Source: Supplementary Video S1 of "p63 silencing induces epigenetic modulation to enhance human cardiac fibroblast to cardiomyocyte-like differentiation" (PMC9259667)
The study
The authors deliver genes by lentivirus to adult human cardiac fibroblasts, grown from the ventricles of heart failure patients, and test whether different factor combinations turn them into cardiomyocyte-like cells.

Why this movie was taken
It belongs to a set of three comparing treatments in a functional co-culture test. Here the fibroblasts received GMT (Gata4, Mef2c and Tbx5), a standard reprogramming cocktail, with a GFP label. One week later they were replated at 1:10 onto untreated neonatal rat cardiomyocytes, which carry no GFP; the paper reports this test after 4 weeks of co-culture. Single panel, fluorescence: green is GFP and marks the treated human cells; the unlabelled rat cells are not marked by any colour. The methods describe recording at room temperature on an inverted epifluorescence microscope, with electrical field stimulation available; whether this clip was stimulated is not stated. No clock or scale bar is visible in the supplied frames; the frame interval is not stated. Some of the 150 frames are duplicates.

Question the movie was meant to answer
What, if any, movement or shape change do the GFP-labelled cells show over the recording?

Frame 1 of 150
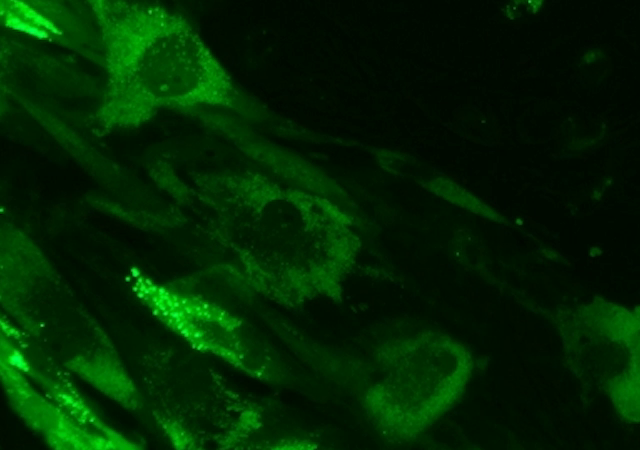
The GFP-labelled cells are adult human ventricular fibroblasts carrying GMT, sharing the dish with neonatal rat cardiomyocytes that carry no label. Beside the labelled group, very faint cell outlines and a few dim granular bodies can just be made out; some are probably rat cells, but their species and type cannot be told. In a working cardiomyocyte, an action potential lets calcium in, the sarcoplasmic reticulum releases more, and sarcomeres shorten the cell; gap junctions pass the excitation to neighbours. Gata4, Mef2c and Tbx5 are meant to switch on the genes for this machinery, and the rat cells offer electrical and mechanical cues. The test is whether the human cells shorten rhythmically themselves. A beating rat cell could also tug an attached fibroblast passively, so movement alone would not prove conversion.

At this moment the labelled cells look largely fibroblast-like: some are broad and flat with ragged edges, others are long spindles lying roughly parallel, and no cross-striations are visible, although diffuse GFP would not necessarily reveal sarcomeres. Large oval nuclei stand out because they are dimmer than the surrounding cytoplasm, so much of the signal is cytoplasmic. One elongated cell is packed with bright granules, probably lysosomes, lipofuscin or aggregated GFP, which could serve as natural markers of any shortening. A single frame cannot show whether any cell is contracting or at rest.

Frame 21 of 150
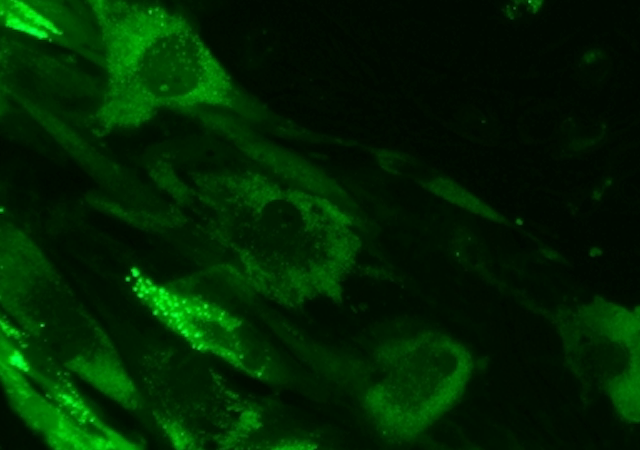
The GMT-treated cells stay mechanically quiet over this stretch: none visibly shortens, twitches or relaxes. The granules in the packed spindle cell keep their spacing and position, and the ragged margins and nuclei of the broad cells also stay put, so neither a whole-cell contraction nor a local pull is detectable. Fibroblasts normally carry steady actomyosin tension through stress fibres anchored at adhesions, which holds shape without a beat, and that would fit what is seen here.

The stillness also says something about the unlabelled layer. If rat cells were beating hard against the labelled cells, passive tugging should appear, and it does not. The faint cells and dim granular bodies beside the labelled group hold their places too. If those are rat cells, they are not visibly beating here, perhaps slowed by room temperature or unpaced; rat cells elsewhere or hidden beneath could still be active but poorly attached to the human cells. Because the frame interval is unknown and some frames are duplicates, this window could still be shorter than the pause between beats, so it does not yet show that the cells cannot contract.

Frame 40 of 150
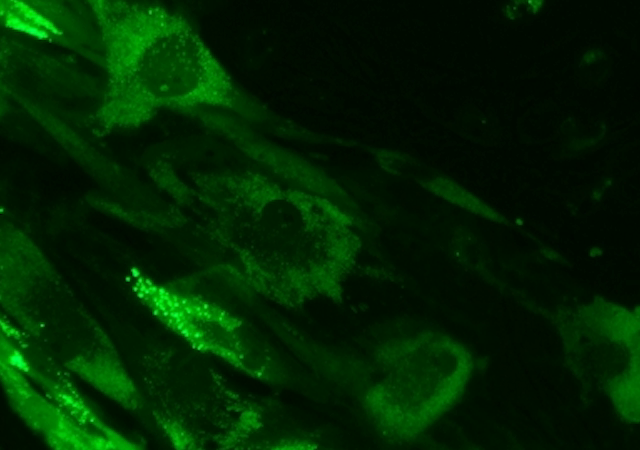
The GMT-treated cells remain at a mechanical standstill: the granules in the packed spindle cell keep the same spacing, and its neighbours' edges hold their shape, so there is no sign of a shortening and relaxation cycle. The quiet stretch is now about twice as long, which makes a fast, regular beat less likely, though a slow or paced one remains possible.

The granules do not visibly shuttle along the cell either. In living cells, lysosomes and similar vesicles often move along microtubules within seconds to minutes, so the stretch is probably brief, or the granules are immobile aggregates or slowed by room temperature.

GFP here reports cell identity and shape, not calcium or voltage. A cell could therefore be electrically active without enough organised sarcomeres to shorten, and that partial conversion would look the same as an unconverted fibroblast.

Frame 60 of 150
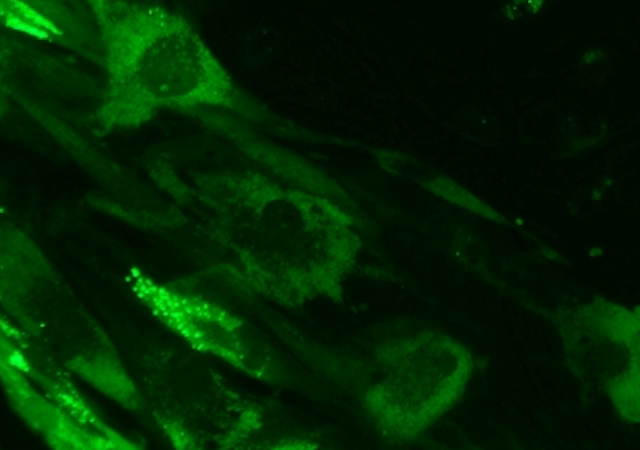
The GMT-treated cells still do not beat: across this third interval the granules in the packed spindle cell keep their arrangement, and the broad cells' edges and nuclei stay in place, with no shortening or tug that comes and goes. The cells also stay spread and attached, without blebbing or retraction, so there is no visible sign that acute damage explains the stillness.

In other work, Gata4, Mef2c and Tbx5 reprogram mouse fibroblasts more readily than adult human ones, which usually need extra factors to open cardiac genes and build sarcomeres. These cells may therefore have stopped short of a working contractile apparatus, but that is a guess: absent pacing or silent rat neighbours would look the same, and the unknown frame interval still leaves room for a rare beat.

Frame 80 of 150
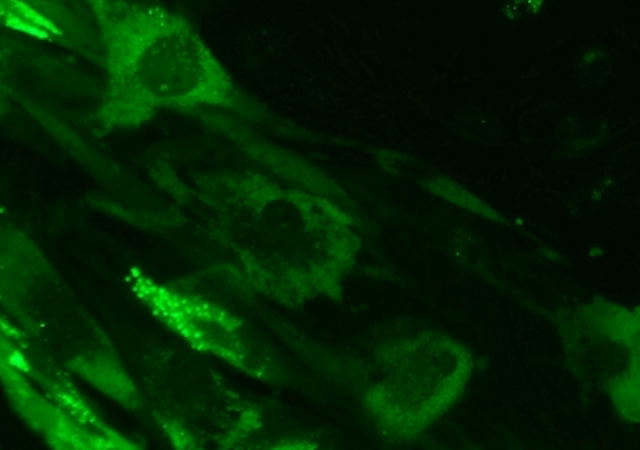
The GMT-treated cells stay still past the midpoint of the recording, with no twitch, slow shortening or passive tug. This matters inside the cells as well as at their edges. A cell firmly anchored at both ends could build tension with little change in length, but uneven sarcomere shortening would usually still shift its contents. Here the nucleus of the broad, ragged cell keeps its outline and its place within the mottled cytoplasm, and the granules in the packed spindle cell hold their spacing, so neither internal strain nor whole-cell shortening is detectable.

The continued quiet makes repeated beating less likely and fits cells that still hold steady fibroblast-like tension. It does not tell us whether they lack sarcomeres, lack excitation, or simply receive no trigger from the unlabelled rat cells or from pacing.

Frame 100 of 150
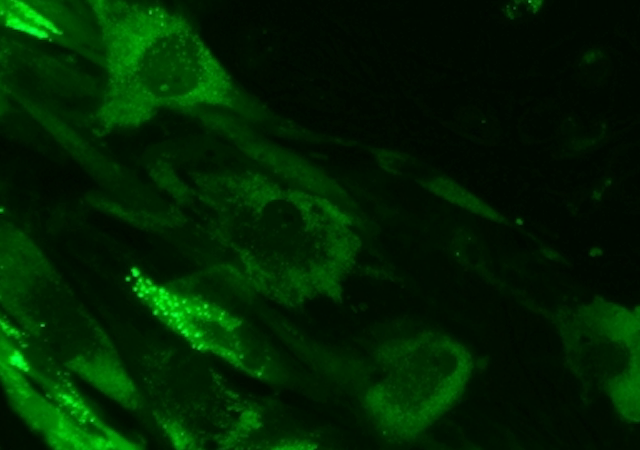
The GMT-treated cells still do not contract, and two-thirds of the recording has now passed without a visible beat. All the labelled cells soften slightly early in this stretch and then sharpen again together, yet the granules in the packed spindle cell keep their spacing and the cell keeps its length. A shortening cell should draw its granules together along its axis and then let them spread again, so this slow, shared change is most likely a focus drift rather than a contraction; a purely vertical heave of the layer is possible but less likely.

The thin spindle cell at the edge of the group is also informative. A slender process has little bulk to resist a pull, so a beating neighbour attached to it should bend or stretch it, yet it stays in place. This supports the view that little rhythmic force is reaching the labelled cells, whether because the unlabelled rat cells are quiet or because the two are poorly coupled mechanically. It still does not reveal whether GMT has switched on cardiac genes without producing a working contractile apparatus.

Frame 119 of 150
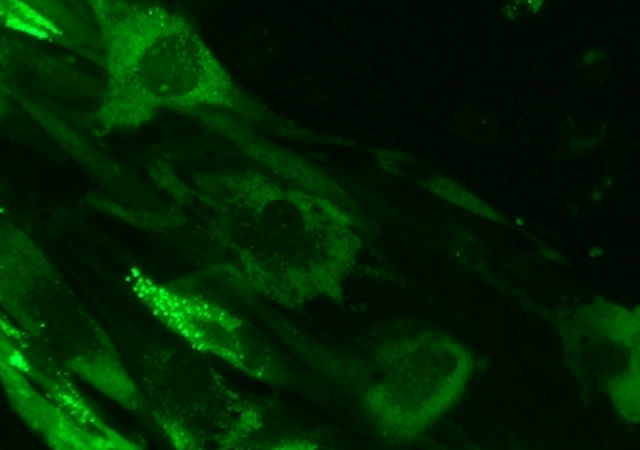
The GMT-treated cells show no visible change again, so the mechanical standstill now covers about four-fifths of the recording. The granules in the packed spindle cell and in its neighbour keep their spacing, and the cell margins hold their positions, with no shortening followed by relaxation.

Reprogramming is usually uneven in other studies: a few cells may acquire working sarcomeres while most stay fibroblast-like, so one beating cell among still neighbours would have been a plausible partial success. Here none of the labelled cells, whether broad, spindle-shaped or granular, moves alone or with the others. The cells probably remain held by steady actomyosin tension at their adhesions. One field holds too few cells to rule out rare contractile ones elsewhere, and without known pacing or a signal from the rat cells, the stillness cannot separate missing contractile machinery from missing excitation.

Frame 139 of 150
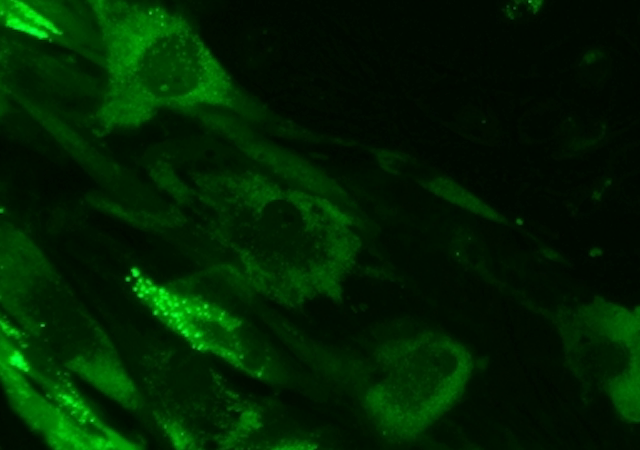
The GMT-treated cells remain mechanically quiet almost to the end of the recording. The granules in the packed spindle cell keep their spacing, and the nearby broad cell keeps its ragged edge and nuclear outline, so neither shows a shortening and relaxation cycle. There is no slow, cumulative shape change either: the cells are not visibly migrating, spreading or retracting, which fits adherent fibroblast-like cells holding steady tension over a probably short recording.

For the movie's question, the answer so far is no detectable movement: no twitch appears in any recorded frame up to this point, so only an event falling wholly between recorded images, or too small to resolve, could have been missed. That gives no functional evidence of conversion in this field. It does not show that GMT failed to activate cardiac genes; sarcomere staining could test for contractile structure, while calcium imaging during confirmed pacing could test whether excitation reaches these cells.

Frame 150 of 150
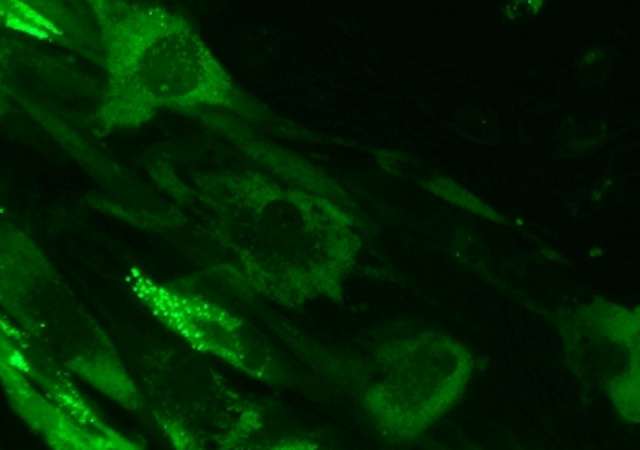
The GMT-treated cells end the recording as they began it, adherent and without a detectable beat. In this last stretch the packed spindle cell keeps its length and its granules keep their spacing, while the neighbouring cells hold their edges and nuclei in place, so no cell shortens alone or is pulled by a neighbour. What does change over the whole recording is the GFP signal, which has faded smoothly by about 12%. A steady one-way loss without pulses fits photobleaching; this label does not report calcium or voltage, so the fade is no sign of activity.

The movie's answer is therefore no visible movement or shape change in the labelled cells of this field. The simplest reading is that these cells keep a fibroblast-like mechanical state, with steady tension at their adhesions and no working cycle of excitation and sarcomere shortening. GMT could still have switched on some cardiac genes without assembling that whole chain. In the companion recordings of the other two treatments, labelled cells do move rhythmically, so this kind of recording can reveal beating when it occurs. Because pacing, rat-cell activity and frame interval are unknown, the stillness shows a lack of observed contraction, not an inability to contract; a fair comparison needs matched recording conditions.

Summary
A beating cardiomyocyte couples excitation to shortening: an action potential admits calcium, the sarcoplasmic reticulum releases more, and sarcomeres contract. GMT is meant to switch on genes for this machinery in adult human fibroblasts, while unlabelled rat cardiomyocytes offer electrical and mechanical cues. At frame 1 the GFP-labelled cells look largely fibroblast-like, either broad and ragged or spindle-shaped, with no visible striations. At frames 40, 80 and 119 the granules in the packed spindle cell keep their spacing, and the broad cells keep their edges and nuclei in place. At frame 150 the cells match their starting shapes. No labelled cell visibly shortens, relaxes, migrates, retracts or is tugged by a neighbour, and the faint unlabelled cells beside the group hold still as well. The only lasting change is a smooth fade of the GFP signal by about 12%, which fits photobleaching. The cells probably hold steady actomyosin tension at their adhesions, as fibroblasts do, though tension was not measured. In other work GMT alone was inadequate for human cardiac fibroblasts, whereas GMT plus Mesp1 and Myocd gave cells that beat in co-culture with rat cardiomyocytes (PMC8247073). Elapsed time is unknown because the frame interval is not stated and some frames are duplicates.

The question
The GFP-labelled cells show no detectable movement or shape change. Frames 1, 40, 80, 119 and 150 show this, and so does every frame between them: granule spacing, cell length, margins and nuclear outlines all stay the same. Sharpness rises and falls slowly in all the labelled cells together, softest near frame 86, which fits focus drift rather than a beat. Across the field no part of a labelled cell shifts by more than a small fraction of a granule's width, whereas labelled cells in the companion recordings of the other two treatments move rhythmically, by several times as much on screen. If the three clips were recorded at similar rates, this one would span a dozen or more of their cycles, so a regular beat is unlikely to have been missed; their magnification and timing are not confirmed, however. For this field, the movie answers the descriptive question clearly. It answers only partly whether GMT-treated cells can contract. Pacing, rat-cell activity and real duration are unknown, so missing sarcomeres, missing excitation and poor coupling to the rat cells all remain possible.

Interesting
First, a few spindle cells are packed with bright granules while most neighbours have smoother signal. These could be lysosomes or lipofuscin in stressed or aged cells, or aggregated GFP. The granule-packed cells fade somewhat less than the broad ragged cell at similar brightness (roughly 8 to 11% against 12 to 15%), which would fit a more light-stable fluorophore, but uneven illumination could also cause it. The granules are clear, but their identity is uncertain; LAMP1 staining, anti-GFP staining and an untransduced autofluorescence control would separate these options.

Second, several nuclei are dimmer than their cytoplasm, although free GFP usually enters nuclei. The signal may be partly held in the cytoplasm, or autofluorescence or thick cytoplasm may contribute. I am fairly sure of the contrast, less so of its cause; confocal imaging with a nuclear dye and photobleaching would test it.

Third, signal strength varies widely between cells. This could reflect uneven vector dose or promoter activity, and perhaps uneven factor levels, but cell thickness also matters, so confidence is low to moderate. Staining each cell for Gata4, Mef2c, Tbx5 and a sarcomere protein would show whether GFP brightness predicts factor level or conversion.

